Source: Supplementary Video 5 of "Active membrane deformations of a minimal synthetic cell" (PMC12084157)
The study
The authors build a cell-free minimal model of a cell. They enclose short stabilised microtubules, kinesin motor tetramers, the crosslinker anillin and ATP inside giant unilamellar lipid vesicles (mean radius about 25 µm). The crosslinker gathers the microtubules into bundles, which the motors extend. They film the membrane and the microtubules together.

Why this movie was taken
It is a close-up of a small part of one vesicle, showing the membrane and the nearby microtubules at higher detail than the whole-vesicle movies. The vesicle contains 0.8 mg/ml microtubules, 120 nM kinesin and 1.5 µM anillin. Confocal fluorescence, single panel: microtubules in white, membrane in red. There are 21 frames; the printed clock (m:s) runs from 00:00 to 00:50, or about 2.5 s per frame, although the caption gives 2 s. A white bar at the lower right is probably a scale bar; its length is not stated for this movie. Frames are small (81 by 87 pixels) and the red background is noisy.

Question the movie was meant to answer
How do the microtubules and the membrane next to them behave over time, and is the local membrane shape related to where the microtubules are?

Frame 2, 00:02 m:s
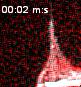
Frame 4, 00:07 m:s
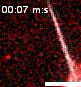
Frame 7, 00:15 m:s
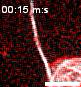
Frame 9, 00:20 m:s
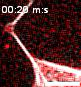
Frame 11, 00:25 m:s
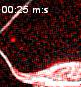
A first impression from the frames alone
A filament-poor stretch of the tube appears before the kink and becomes the hinge. Seen: at 00:15 a lipid-rich stretch interrupts the filament signal at a mild bend. At 00:17 the kink has a lipid-rich spot of similar position, and at 00:20 a sharp elbow joins two straight, filament-rich arms. A smooth, filament-rich bend at 00:25 did not kink. Inference: sliding pulls the core into segments, and the remaining gaps set where the protrusion folds and, in the whole-vesicle view, where it branches. The order (gap first, kink later) makes the gap a candidate cause, not just a result of folding.

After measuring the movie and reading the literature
One tube folded where its core was thin
In one lipid tube pushed out by microtubules, a stretch with about 30-40% less microtubule signal was visible one or two frames (2.5-5 s) before the tube folded sharply there and later branched, but this was seen in one event only, and other gaps and bends in the same vesicle did not follow the pattern.

When a bundle of microtubules pushes a tube out of a lipid vesicle, the bundle inside should set how easily the tube bends. The first reader saw one tube with a microtubule-poor stretch just before it folded there, and proposed that such gaps decide where tubes fold and branch.

The counts limit this at once. It is one event in one vesicle. Two gaps lay along the tube at 00:12; the shallower became the fold and the deeper one did not within the following 8 s or so. Of two sharp folds in this tube, one was microtubule-poor and one (00:30) was not, at 1.08 of median. In another, dimmer stretch of tube in Video 1 the microtubule minimum met the sharpest bend in 1 of 11 frames. Videos 1 and 4 hold the same event, so there is no independent repeat.

The observation itself holds. Microtubule signal at the future hinge is about 28% below its flanks at 00:15, 32% at 00:17 and 58% at 00:20, while the bend there grows from 13 to 32 to 76 degrees. Microtubule-only Video 4 gives 0.63, 0.57 and 0.43 of tube median, with a shallow dip of 0.86 one frame earlier. At 00:15 the gap was not the single sharpest bend. The pink colour is partly clipping of the red display. Pixels beside the core still show extra red and the red profile widens, though total red at 00:20 is no higher than on the flanks. The microtubule profile also widens at 00:17 and 00:20, so some dimming may be spreading of the bundle.

The movie is a crop of Video 1. Outside the crop, a third tube grows from the elbow from 01:52, making a branch. Seen, then: gap, fold at the gap, wider elbow, branch from the elbow. Untested: that the gap caused the fold, that bundle ends meet there, and that a freed bundle end drove the branch. I give a weak joint about 45% for this event, with joint development of gap and bend, and chance, at about 25% each. Faster frames and many tubes would decide it.

The paper pictures this tube in Fig. 3c as transient 'poking', with the elbow at 20 s but without the 15 s frame, and says bundles buckle and break. I found no passage linking a gap to a fold. Figs 2, 4 and 5 and the SI figure pages were not opened. The nearest other paper I opened, PMC12709404, simulates branched tubes driven by internal filaments. What is left as new is one timed example, not a rule.

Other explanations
1. Gap and bend develop together, or bending thins/splays the bundle (about 25%). For: the gap deepens with angle; a 10-13 deg turn already exists at frame 7; the MT profile widens in frames 8-9. Against: weak dip at frame 6.
2. Chance coincidence of one of several gaps with a fold set by outside forces (about 25%). For: 1 of 2 gaps, 1 of 2 folds, 1 of 11 frames. Against: gap and hinge stay together for 3-4 frames at 32-39 px from the base of a 70-80 px tube.
3. Focus or tilt (about 5%). Video 1, the parent movie, is a projection, and red width rises while MT falls; not fully excluded.
4. Clipping or colour compression: explains part of the pink contrast, but not the MT drop in MT-only Video 4.

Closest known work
PMC12709404 (opened, keyword passages), nearest besides the source: simulated vesicles with internal active filaments give unstable branched tubes and short-lived tethers. Same: active filaments, branching tubes. Different: simulation, and no passage I read ties a core gap to a hinge. PMC12084157 (source, opened): same event pictured, bundles break and buckle; no gap-fold link found. Abstracts only, not opened: PMC3605414 (minimum fibre number for stable filopodia), PMC9730755 (kinesin-driven bending of MT bundles without membrane), PMC4639704 (simulated motor-powered MT bundles). Left as new: one timed example of gap, fold, then branch in the same place. The literature search was short (title/abstract search only).

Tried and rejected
R-G alone as a membrane measure (clipped; replaced by off-core pixels and the MT-only movie). Spearman MT vs turn in Video 1 frames 53-63: -0.68 to +0.35, no consistent sign; the tube there is dim, so a weak negative. The same measure finds the known case in frames 8 and 9 (rho -0.40, -0.76), is weaker in frame 7 (-0.32) and near zero in frame 6 (-0.08). Other bends of the main tube at their sharpest point: frame 6, MT 0.73 at 17 deg; frame 11, 1.03 at 22 deg; frame 12, 1.25 at 28 deg; frame 13, 1.08 at 60 deg; frame 14 junction, 0.76 at 127 deg along the chosen path, a branch point. Thin tube in frames 11-18: too dim. Red swelling in frames 98-100 sits on a nearly straight tube.

